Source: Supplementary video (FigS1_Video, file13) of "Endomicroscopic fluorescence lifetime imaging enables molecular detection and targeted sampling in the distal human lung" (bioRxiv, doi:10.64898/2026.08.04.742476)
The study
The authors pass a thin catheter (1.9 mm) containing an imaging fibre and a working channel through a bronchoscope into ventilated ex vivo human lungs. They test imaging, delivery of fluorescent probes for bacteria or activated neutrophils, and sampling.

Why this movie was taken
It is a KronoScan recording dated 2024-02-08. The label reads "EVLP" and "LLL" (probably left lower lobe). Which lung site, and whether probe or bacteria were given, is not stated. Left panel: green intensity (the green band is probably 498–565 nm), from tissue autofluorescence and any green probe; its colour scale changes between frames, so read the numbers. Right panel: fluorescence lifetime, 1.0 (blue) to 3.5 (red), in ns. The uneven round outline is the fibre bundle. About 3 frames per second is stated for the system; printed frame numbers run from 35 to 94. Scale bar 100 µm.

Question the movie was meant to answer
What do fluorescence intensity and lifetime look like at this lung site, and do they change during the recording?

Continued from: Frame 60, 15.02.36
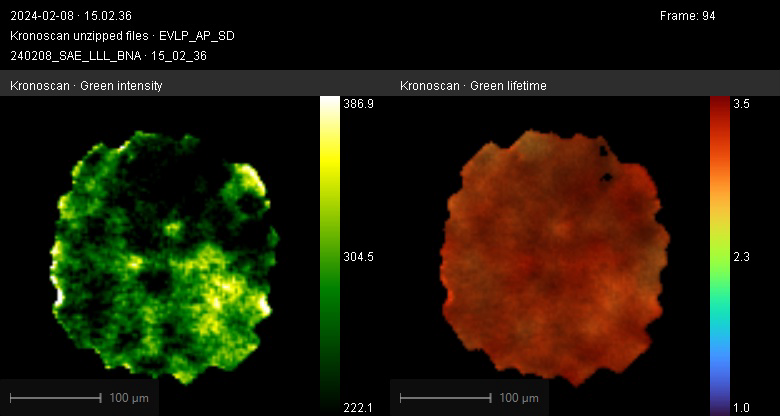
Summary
In the distal lung, elastin-rich septa separate air spaces and recoil as air moves. Here the tissue is first dim (frame 35, top of scale 106), with strands and then, abruptly at frame 41, a rounded space probably representing alveolar walls. The tissue slides or inflates during the first 5 s (elapsed times assume 3 frames per second; the printed clock does not advance). From frame 51, at about 5 s, a bright emitter arrives, most likely fluorescent liquid from the catheter. It pulses through frames 51–56 and surges again near frames 61, 69, 75, 83 and 89, until about 18 s; between surges it thins or leaves. Sharp fronts at frame 69 suggest air and liquid exchanging within one scan, while the rounded dark area at frame 75 is probably trapped air. Tissue-like patches reappear around alveolus-sized spaces at frames 65–68 and 78–82, and a compact body at 86–88. By frame 94, at about 20 s, the signal is still slowly fading, but its floor (222) remains above the whole pre-flood range.

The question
The movie answers this partly. Intensity changes greatly: the scale top stays at or below 128 before frame 51, reaches about 1,900 at frame 54 and 770–1,190 in most later surges, and ends at 387. Bright liquid usually reads 3.3–3.5 ns (frames 57, 69 and 75), though frame 56 reads 3.0–3.1, perhaps because the lifetime map blends neighbouring frames. As liquid thins, the field shifts toward 3.0–3.2 ns (frames 65–68 and 94). Tissue outside the liquid reads shorter: about 2.4–2.8 ns in the brightest folds before flooding (frames 41–47) and about 2.6 at frames 86–87. These fit the 2–3 ns reported for human lung background [PMC6363193], but so few pixels return a value that the tissue baseline is only sketched. Liquid and air movement explains most changes; bleaching or cell activation could not reverse so quickly. The liquid's identity, bacterial labelling and neutrophil activation remain unproven.

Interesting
1. Surges recur about every 2–3 s, with abrupt losses and often gradual thinning or refilling. Ventilation may drive liquid plugs and films through small airways. An earlier ventilated human lung study used 12 breaths per minute, one every 5 s, and gave probe through the imaging device as five 0.1 mL portions [PMC7485201]. If this lung was handled alike, hand-delivered portions could suit the timing as well as breathing does. Confidence is high for rapid exchange, low for its driver. Test: synchronise imaging with airway pressure and a syringe log, then pause ventilation.

2. The 20–25 µm core at frames 86–88 reads about 2.6 ns, rising to 2.9 just before liquid returns; this is shorter than the liquid and like the pre-flood tissue. It could be a folded septum, a macrophage or mucus. Confidence is moderate that it is attached, low on identity. Test: image before and after washing, then sample or biopsy the site for elastin and CD68 staining.

3. Lifetime shortens along nearly the same curve in all three thinning phases, from about 3.4 ns when bright to 3.1 when the mean signal is near 260, yet it stayed long in the fading liquid at frame 58. A steady shorter-lived emitter beneath thinning liquid fits. If it reads 2.6 ns it must supply roughly 130–145 units, about three times the mean pre-flood tissue signal (40–53). Closer contact with septa, probe bound to tissue or changed probe surroundings may therefore add to plain autofluorescence. Confidence is moderate for mixing, low for the second emitter. Test: phasor or two-component fits against tissue without probe and a dilution series of the liquid, repeated after washing.

